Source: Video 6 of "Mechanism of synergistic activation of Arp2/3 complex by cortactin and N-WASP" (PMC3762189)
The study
The authors use purified proteins, without cells, to ask how two kinds of activator, N-WASP (its VCA region) and cortactin, act together on Arp2/3 complex, which starts new (daughter) actin filaments as branches on the sides of existing (mother) filaments. They combine single-molecule TIRF microscopy, bulk polymerization assays and mathematical modelling.

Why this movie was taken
Full-length cortactin has an N-terminal acidic region (NtA), which contacts Arp2/3 complex, and repeats that bind actin filaments. Here only an NtA fragment (residues 1–48), lacking the repeats, is filmed during active branching. Green: actin (1 µM, 33% Oregon-Green labelled). Red: Alexa568-NtA (10 nM). Unlabelled: 10 nM Arp2/3 complex and 350 nM VCA. Single two-colour panel; filaments are tethered to the coverslip. The red channel was taken at 11 frames per second and the green at 1.7 (15 red images per green one), so green updates less often. No clock or scale bar is visible in the two frames checked.

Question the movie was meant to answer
Where, if anywhere, does the NtA fragment bind on the actin network, and when and for how long relative to any changes in the filaments?

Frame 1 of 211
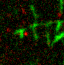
Purified proteins are rebuilding a branched actin network on the coverslip. Normally, VCA hands actin monomers to Arp2/3 complex and activates it on the side of a mother filament, and the complex then starts a daughter at roughly 70° that elongates from its free barbed end. In other work, cortactin contacts both Arp2/3 complex, through its acidic NtA, and filaments, through its repeats, and so favours branch junctions. The NtA fragment has lost the filament grip, so the movie tests whether contact with Arp2/3 complex alone can hold it on the network, and whether it arrives before, during or after a daughter appears. VCA, which also binds Arp2/3 complex, is in 35-fold excess over NtA and may compete with it.

Branching is already under way: labelled actin forms short filaments that meet at angles, including a compact two-armed structure that is probably a mother with a young daughter, although crossing filaments can look similar. NtA does not decorate the filaments. Its strongest spot sits just beside that structure rather than clearly on it, a second lies near the end of another filament, and others rest on bare surface. Arp2/3 complex is unlabelled, so one frame cannot separate binding from chance adsorption to the glass; dwell time and later actin growth must decide.

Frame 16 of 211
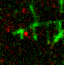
NtA is still not exchanging on and off the filaments in any clear way. Its strongest spot has stayed fixed beside the two-armed structure throughout, about 1.4 s at the stated red frame rate, without moving onto it and with no new branch appearing there. Long dwell alone does not show binding to Arp2/3 complex, because weaker NtA spots on bare surface also stay in place, as expected for molecules stuck to the glass. The spot near the filament end behaves differently: it fades, brightens again and is almost gone now. That could be repeated brief binding, dye blinking or local wobble.

Actin changes only once, early in the interval, and then looks the same because its channel updates slowly. A short filament and the thick filament below it now meet, probably because loosely tethered segments swing thermally. At 1 µM actin, barbed ends are known to add only tens of nanometres per second, so growth over this time would be below resolution.

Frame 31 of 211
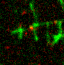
An NtA molecule now appears on the actin network, the first good candidate for binding through Arp2/3 complex. It arrives by frame 19 at a short actin stub beside the central junction and is still there at frame 31, at least 1.1 s later at the stated rate. Because NtA lacks the filament-binding repeats, the likeliest anchor is an Arp2/3 complex on the filament, possibly one at a branch point or at the stub's end. Chance sticking to glass under the filament remains possible. The stub was already faintly visible before NtA became obvious, and no new daughter has clearly grown from it. With actin refreshed only once, NtA's arrival cannot be timed against nucleation.

The strong spot beside the two-armed structure dims, recovers in exactly the same place, then dims again. That fits dye blinking on an immobilised molecule better than unbinding and precise rebinding. Another NtA on bare surface is bright only at frame 23, showing how brief nonspecific visits can be.

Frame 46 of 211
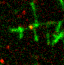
The NtA molecule at the central junction stays bound through this whole interval, so its visit now lasts at least about 2.5 s at the stated rate, and actin is building up underneath it. At the one actin refresh the stub is brighter than at the previous update, while NtA keeps its place at the stub. This is what a daughter just starting from an NtA-bound Arp2/3 complex would look like, although a stub settling toward the glass could also brighten.

Just after that refresh NtA shifts slightly in a single step and then stays at the new position, whereas the equally bright NtA beside the two-armed structure had not shifted at all. A molecule riding on a filament would move that way, so this favours an anchor on actin, probably Arp2/3 complex.

Dwell time alone does not prove the anchor: an NtA spot on bare glass above the two-armed structure lasts just as long. Elsewhere contact is brief. NtA near the far end of the horizontal filament is visible until about frame 40, then lost through unbinding or bleaching. The NtA just off the two-armed structure's outer tip, present on and off since the start, flickers at 35–41 and goes dark. A bright molecule lands on empty surface by frame 46.

The outer arm straightens once, probably thermal swinging.

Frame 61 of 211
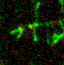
A daughter filament is probably emerging at the central junction, with the NtA molecule still bound at its base. NtA's visit now lasts at least about 3.8 s at the stated rate; it dims around frame 56 and recovers in the same place, probably blinking. At the interval's single actin refresh the stub has brightened again, and its bright part now covers about twice the area it did at frame 17. The new actin extends away from NtA, which stays on the edge facing the junction. That is the arrangement expected if NtA sits on the Arp2/3 complex that started the daughter while the barbed end grows away from it. Swinging into the illuminated layer could add to the brightening, since several other arms swing at the same refresh, but the increase has now run through two updates.

The bare-glass NtA that had matched this dwell is lost around frame 55.

NtA also samples other sites: the vertical filament's tip only at frame 56, and, from frame 59, the bend of the two-armed structure, a plausible branch point. That bend already existed, so this molecule would be joining a formed junction. NtA reappears near the horizontal filament's far end from about frame 48, through rebinding or blinking.

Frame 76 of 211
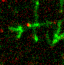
The NtA molecule at the base of the growing stub ends its long visit: it stays bright through frame 70, is faint at 71 and is gone at 72, giving a dwell of about 4.7 s from its first clear appearance. So fast a loss fits one molecule, but unbinding and bleaching look the same. During its stay it wobbled about three times more along one axis than the equally bright NtA stuck beside the two-armed structure, which supports an anchor on mobile actin. The stub persists after the loss, so if NtA was holding an Arp2/3 complex there, the branch did not need it to remain.

At frame 76, NtA is bright again, now at the stub's outer end. A second molecule may have touched the growing end, or the first may have gone dark and reappeared on a swinging stub. The actin image has not refreshed since frame 62, so it could be lagging behind such a movement.

At that refresh, the two-armed structure's arm and other filaments swing. NtA leaves the two-armed bend after about frame 64, making that contact brief, while it still flickers near the horizontal filament's far end.

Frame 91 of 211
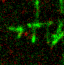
NtA makes only a fleeting visit to the outer end of the central stub, which keeps growing as a probable daughter. The molecule is bright in frame 76 alone, dark at 77, weak at 78–79 and essentially lost by 81, so this appearance lasts under about 0.5 s, ended by unbinding or bleaching. When actin refreshes at frame 77, the stub is slightly longer and reaches the place NtA had occupied. This supports contact with the stub's end and a lagging actin image, but still allows either a second molecule or blinking of the first. NtA has not returned to the stub's base.

A weaker NtA lies against the upper side of the lower filament segment, clearest around frames 79–83 and faded by 89–91. Faint signal was already there before the segment appeared to swing toward it, so sticking to glass remains possible. NtA also persists on bare surface between the filaments from frame 78 to 91, exactly where the strong NtA beside the two-armed structure sat at the start, so one stuck, blinking molecule may account for both.

The thin filament now lines up with the horizontal filament's far end, probably through swinging rather than new branching.

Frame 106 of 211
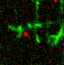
The actin network rearranges while NtA makes no firm new binding event on it. The probable daughter at the central junction is a little longer again after this interval's actin refresh at frame 92, now without NtA at its base, so its growth does not depend on a visible NtA staying there. At the same refresh the lower segment has pivoted to point the other way, while the thick filament beside it straightens and a curved arm becomes distinct at its side. That arm could pass for a branch, but it is far longer than polymerization could build between two actin images, about 1.4 s at the stated red rate. Swinging or bending of existing, loosely tethered filaments is more likely; the thin filament seen before may now form part of it.

NtA between the two-armed structure and the lower segment is dark from frame 93 to 104, then bright in the same place at 105–106. Blinking of a stuck molecule fits, though another could have landed there. NtA also visits bare surface, strongest around frames 93–98. On actin, only weak signals remain: along the two-armed structure's short arm until about frame 100, and near the horizontal filament's far end, fading by 106. Neither is strong enough to establish binding through Arp2/3 complex.

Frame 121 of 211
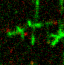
The central stub is now a distinct arm, roughly three times the size it had at frame 17, and it is best read as a daughter elongating from the place where NtA had been bound. When actin refreshes at frame 107 it also swings upward about its base, so part of the jump may be swinging into the illuminated layer.

At the same refresh the two-armed structure pivots as a unit: its outer arm drops, its short arm swings toward the neighbouring NtA, and its upper tip, until now a bump, stands out as a third short arm. Arms turning together suggest a real mechanical junction rather than crossing filaments, though one refresh cannot settle it.

The NtA beside it does not follow. It is dark or faint from frame 109 to 113, bright at 116, dark at 119 and bright at 121, always in one place, so a blinking molecule stuck to glass is likelier than one held by Arp2/3 complex.

NtA at the far end of the thin horizontal filament flickers from frame 111 to 121, dark at 113, 118 and 120. It lies where NtA has flickered since about frame 20, so it may be the same surface-held molecule. NtA just above the outer arm, from about frame 117, is likewise back at a spot occupied at the start of the movie. Neither coincides with resolvable growth.

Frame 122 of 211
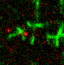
The thick filament's arms swing about the place where they meet, without any sign that NtA has started a new branch. At this single actin refresh, the arm that slanted down and away now points almost straight down, and the side arm appears longer, reaching a faint segment beyond it. Polymerization cannot add that much between two actin images, about 1.4 s apart, so the arm has probably swung or flattened into the thin illuminated layer. The shared meeting point fits a branch junction, but crossing filaments remain possible. No distinct NtA marks it.

NtA at the thin horizontal filament's far end is dark in this one frame, as it was at 118 and 120, and that stretch of actin fades at the same refresh. A joint loss would fit NtA riding on a filament that moved out of the illuminated layer, but a single dark frame in a flickering molecule says little.

NtA above the outer arm brightens in place while the arm's tip moves away, weakening that candidate. The strong NtA beside the short arm also stays put, again favouring attachment to glass.

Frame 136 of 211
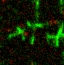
NtA keeps making weak contacts around the network, but none of them can be tied to a new daughter, because the actin image does not refresh during these roughly 1.3 s and so says nothing about growth or swinging.

One NtA molecule appears just off the two-armed structure's upper tip at frame 123, is brightest at 128 and is still flickering at 135, a dwell of at least about 1.1 s. Beside a filament end this could be binding to an Arp2/3 complex there. However, it sits just off the actin, and NtA had already flashed at this same place around frames 107–109, so sticking to glass is more likely.

NtA is visible again from frame 123 near where the thin horizontal filament's far end had faded, and flickers there to 136. This argues against its having left with the filament; blinking on the surface, or on actin now too dim to see, fits better.

The strong NtA beside the short arm nearly vanishes at 131 and recovers in place by 134, again resembling a blinking, immobilised molecule.

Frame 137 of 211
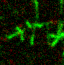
The thick filament's arms swing back about their shared meeting point, which supports thermal motion of flexible, loosely tethered actin rather than new branching. At this single actin refresh, the lower arm that had pointed straight down slants down and away again, and the upper arm dims, probably by leaving the illuminated layer. The lower arm now lines up with the arm on the far side of the junction, so those two may form one continuous mother filament. Which arm is mother and which is daughter remains uncertain, and crossing filaments are still possible.

Faint actin extends again from the horizontal filament's far end toward the place where NtA has been flickering. This partly revives the idea that NtA sits at that filament's end, though swinging past a surface-stuck molecule would look similar.

The strong NtA beside the two-armed structure's short arm is not visible now. After its earlier recoveries, one dark frame cannot separate blinking from unbinding or bleaching.

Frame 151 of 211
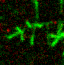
NtA keeps sampling the coverslip and network in brief visits, and none can be tied to nucleation because actin does not refresh during these roughly 1.3 s. Several visits are plainly off actin: one molecule flashes just below the two-armed structure's outer arm at frames 139–140, another appears only around frame 142 and another only around 146, all on bare surface. A further one brightens above the outer arm between 146 and 151, where NtA has been seen repeatedly. With nothing visible to hold them, chance sticking to glass is likely.

NtA touches the central daughter's outer end around frame 142 only, for under about 0.5 s. The daughter is longer than at frame 76, when NtA last touched its end, and this contact is correspondingly farther out, so it is not a return to one fixed anchor. Brief contact with the growing end, or a chance landing beside it, are both possible.

NtA near the horizontal filament's end flickers throughout and sits just beyond the visible actin at 151, so surface attachment remains plausible.

The strong NtA beside the short arm stays dark, making bleaching or unbinding more likely.

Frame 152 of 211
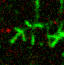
The two-armed structure turns again as a connected unit, and NtA does not follow it. At this actin refresh the outer arm swings down and bends, while the upper tip and, more slightly, the short arm rotate in the same sense around their shared meeting point. The same kind of joint movement occurred near frame 109, so this repeat strengthens the case for a real, flexible junction over crossing filaments. It is thermal motion of existing actin, with no resolvable daughter added.

NtA above the outer arm holds its place as the arm's tip moves away, so it is probably stuck to glass rather than held by Arp2/3 complex on that arm. NtA near the horizontal filament's end also stays put, though dimmer, while the actin leading toward it fades; this again favours surface attachment. Faint NtA signal on both arms is too close to background to call binding.

A small actin spot appears on bare surface below the filaments, possibly a short filament drifting into the illuminated layer.

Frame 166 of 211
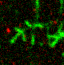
NtA coincides with actin partway along the two-armed structure's outer arm, but the arm has probably swung over a molecule already held by the glass. The signal I called too close to background at frame 152 is distinct from 153–154, strongest around 155, still present at 161, and nearly gone by 164–166, a dwell of about 1 s. NtA cannot grip filaments itself, so on its own this could be contact with an Arp2/3 complex on the filament's side. However, NtA flashed at exactly this place at frames 139–140, when the arm lay elsewhere and nothing but bare surface was visible there. A blinking, surface-held molecule explains both. Actin does not refresh here, so it cannot show whether the arm stayed over it.

A weaker NtA signal appears at the short arm's edge at 164–166, too briefly to judge. The bright NtA above the outer arm dims at 154 and 161 but recovers in place, consistent with a blinking molecule stuck to glass. NtA also visits bare surface well below the network around 153–166.

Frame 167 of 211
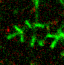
The two-armed structure swings once more as a connected unit, the third such joint movement, which further favours a flexible branch junction over crossing filaments. At this actin refresh the outer arm lifts, the short arm swings inward beneath the junction and the upper arm tilts in the same rotational sense. The swing is thermal motion, but the upper arm is also longer than when it first stood out near frame 107, so it is probably elongating as well.

No daughter has appeared along the outer arm where NtA overlapped it around frame 155. The test is weak: one update allows only a small fraction of a micrometre of growth, near or below resolution, and that NtA may never have been on the filament. NtA above that arm dims but stays in place as the arm swings up toward it, again fitting attachment to glass. The weak NtA at the short arm's edge is lost as the arm moves, so its binding remains unproven.

The isolated actin spot below the filaments becomes larger and brighter, probably because a filament end is settling into the illuminated layer; polymerization is too slow.

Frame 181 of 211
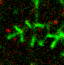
NtA keeps sampling the surface, but no visit can be linked to nucleation, because actin does not refresh during these roughly 1.3 s. The NtA above the two-armed structure's outer arm stays bright throughout with no filament touching it, and NtA beyond the horizontal filament's end is also present throughout at its usual place, so dwell time alone remains poor evidence for Arp2/3 complex binding.

A weaker NtA just beneath the outer arm is distinct at 168–169, dim by 174 and back at 175 and 181. The arm has lifted away from this spot, yet NtA is exactly where it overlapped the arm around frames 154–161. That shows the earlier overlap was most likely a blinking molecule held by the glass, not one on the filament. Repeated visits to a surface-bound Arp2/3 complex are also possible.

Other contacts are shorter: an NtA between the horizontal filament's end and the thick filament lasts only from 169 to 170, and signals beside the short arm and at the neighbouring lower segment's upper end stand out only around 172. NtA beside the vertical filament flickers in place, off the actin axis.

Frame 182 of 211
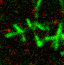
Thermal swinging again reshapes the actin network at this refresh, while the central daughter and the two-armed structure's upper arm continue to lengthen. The daughter at the central junction swings upward about its base and is now several times the size of the stub on which NtA first appeared. The lower segment keeps its upper end nearly fixed while its lower end swings over to the compact actin spot beside it, making a continuous-looking, brighter shape. This is probably existing filaments overlapping: polymerization is too slow to join them in one refresh, and no distinct NtA marks the contact. It shows how easily a swing can imitate a branch or an elongating filament.

The thick filament's lower arm swings to point down, and its upper arm becomes longer and more distinct, now nearly in line with it. Those two could form the mother with the side arm as daughter, the reverse of my frame 137 pairing, so the assignment remains open.

NtA above the two-armed structure's outer arm stays put while that arm lifts and shifts slightly, again favouring attachment to glass. NtA beneath the arm fades, and NtA beside the vertical filament brightens off the actin axis; neither change establishes binding.

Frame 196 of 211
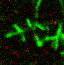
NtA returns for an instant to the base of the central daughter. It is bright in frame 185 alone, at the spot where the long visit of frames 19–71 took place, then gone. The return points to a persistent binding site at this junction, probably its Arp2/3 complex, although a flash this short could also be a chance landing. It also shows that NtA is not reliably retained on a branch that has already formed.

The NtA above the two-armed structure's outer arm stays bright through frame 190, weakens and is lost by 194, about 4 s after it last brightened, through unbinding or bleaching, without any filament having been involved. Dwell time alone therefore cannot identify an Arp2/3 complex anchor; the stub visit is stronger because NtA moved there with the actin and a filament grew from the place.

Other NtA molecules touch bare surface briefly: one below the outer arm only at frames 184–186, another beyond its tip around 189. NtA off the thick filament's upper arm fades at 191 and recovers in place, probably blinking.

A weak candidate is NtA at the lower segment's upper end, clearest at 192–195, where a signal also stood out near 172. It sits at the actin's edge. Actin does not refresh, so nucleation cannot be judged.

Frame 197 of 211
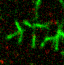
The lower segment swings free of the compact actin spot at this refresh, confirming that their earlier joined shape was overlap rather than new polymer. It now hangs straight down while its upper end stays nearly fixed, probably at a surface tether or a junction. The spot now looks like the bent end of the thick filament's side arm. Weak NtA overlaps the segment's upper end, but it has hardly moved and the filament has turned over it, so Arp2/3 complex at the pivot and NtA stuck to the glass both remain possible.

In the two-armed structure, the upper and short arms rotate together and come nearly into line, while the outer arm barely moves, which partly weakens my picture of a unit turning as a whole. The upper arm was only a bump early on and has lengthened ever since, so it is probably a daughter or a growing filament end that happens to line up with the short arm here. The central daughter also swings, to a shallower tilt, and keeps its length. NtA beside the thick filament's upper arm stays put as that arm dims, favouring glass. No further daughter is distinct.

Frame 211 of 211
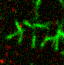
NtA appears beside the two-armed structure's upper arm as the movie ends, but this is probably not a contact with the filament. A signal there at frame 204 is absent at 206 and 209 and bright at 211. It occupies the same place as the NtA that flickered just off the shorter upper tip around frames 123–138. The arm has since grown and swung past that place while NtA stayed there, so a blinking or repeatedly visited site on the glass fits better than an Arp2/3 complex on the filament's side. Actin does not refresh in these roughly 1.3 s.

Other candidates weaken: NtA at the lower segment's upper end is last clear at about 203. On bare surface, one molecule is bright only around 209, and another far below the network reappears in place.

Overall, NtA made one convincing contact with the network, the long stay at the base of the central daughter from frame 19 to 71 as that filament emerged. Its other visits were brief, or recurred at fixed places regardless of where the filaments swung, and it never decorated filament sides. That fits a fragment that can reach Arp2/3 complex at a nascent branch but is poorly retained elsewhere without the filament-binding repeats.

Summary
VCA brings actin monomers to Arp2/3 complex and activates it on mother filaments; daughters then elongate from their barbed ends. NtA can contact Arp2/3 complex but lacks cortactin's filament-binding repeats. NtA made one convincing visit to the network. It bound at the central junction at frame 19 and stayed to frame 71, about 4.7 s at the stated red rate, while a daughter probably emerged there. The actin stub brightened at the next two actin images, extended away from NtA, and kept growing to the end, roughly fourfold in visible area. NtA stayed at its base and wobbled more than an equally bright molecule on glass.

Other NtA was brief or recurred at fixed places whichever way filaments swung. Without the stub visit, NtA overlapped actin no more than chance (about 9% against 11% of detections). In the paper's two branching movies with full-length cortactin, about three quarters overlapped actin (chance about 10%), often persistently at junctions. Those movies used less VCA and Arp2/3 complex, so the comparison is not exact.

Single jumps of arms are thermal swings; the slower lengthening of the stub, upper arm and outer arm is probably elongation, though arms settling into the illuminated layer could contribute. The stated actin rate fits better as one image per 1.7 s, making the movie about 24 s rather than 19 s.

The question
Largely answered for one event. NtA binds at the base of a nascent daughter, probably through Arp2/3 complex. It arrived within about one actin image of the first clear new actin, so whether it came just before or just after nucleation is unresolved. It left, or bleached, after growth had begun, and the daughter persisted. NtA flashed at the same base at frame 185, and briefly at the daughter's outer end at 76 and 142. Contact with the two-armed bend (59–64), before the upper arm stood out at 107, is possible. Apparent contacts on the outer arm (154–161) and upper arm (211) coincide with places where NtA was seen off actin, so they are probably glass-bound. NtA does not hold filament sides. Other work shows that NtA sits on activated Arp3, at a site overlapping that of VCA, and partly protects branches on its own (PMC11102864), consistent with binding here. Arp2/3 complex is unlabelled, so the anchor is inferred.

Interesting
1. NtA, without repeats, stayed at a nascent junction for seconds but returned only for an instant. The Arp2/3 complex contact alone may be enough to find a new branch, with the repeats providing retention. Confidence: moderate; one event, and bleaching could end it. Test: many nascent branches with labelled Arp2/3 complex, NtA and full-length cortactin under matched conditions and measured bleaching.

2. The two-armed structure becomes three-armed. Its upper end is a bump at frame 76, a distinct arm by 107, and longer to the end. This could be a second daughter or a mother end elongating. Confidence: moderate for growth, low for a new branch. Its arms often rotate together (109, 152, 167), suggesting a flexible joint. Test: faster actin imaging and tracking of branch angles.

3. NtA recurs at fixed bare-surface places, such as beyond the outer arm (frames 1–57, 95–136 and 146–193) and beyond the horizontal filament's end (flickering for most of the second half). Stuck molecules may blink, or surface-bound Arp2/3 complex may recruit NtA repeatedly. Confidence: high for recurrence, low for cause. Test: omit Arp2/3 complex, use an acidic-motif mutant of NtA, and measure blinking of immobilised NtA.

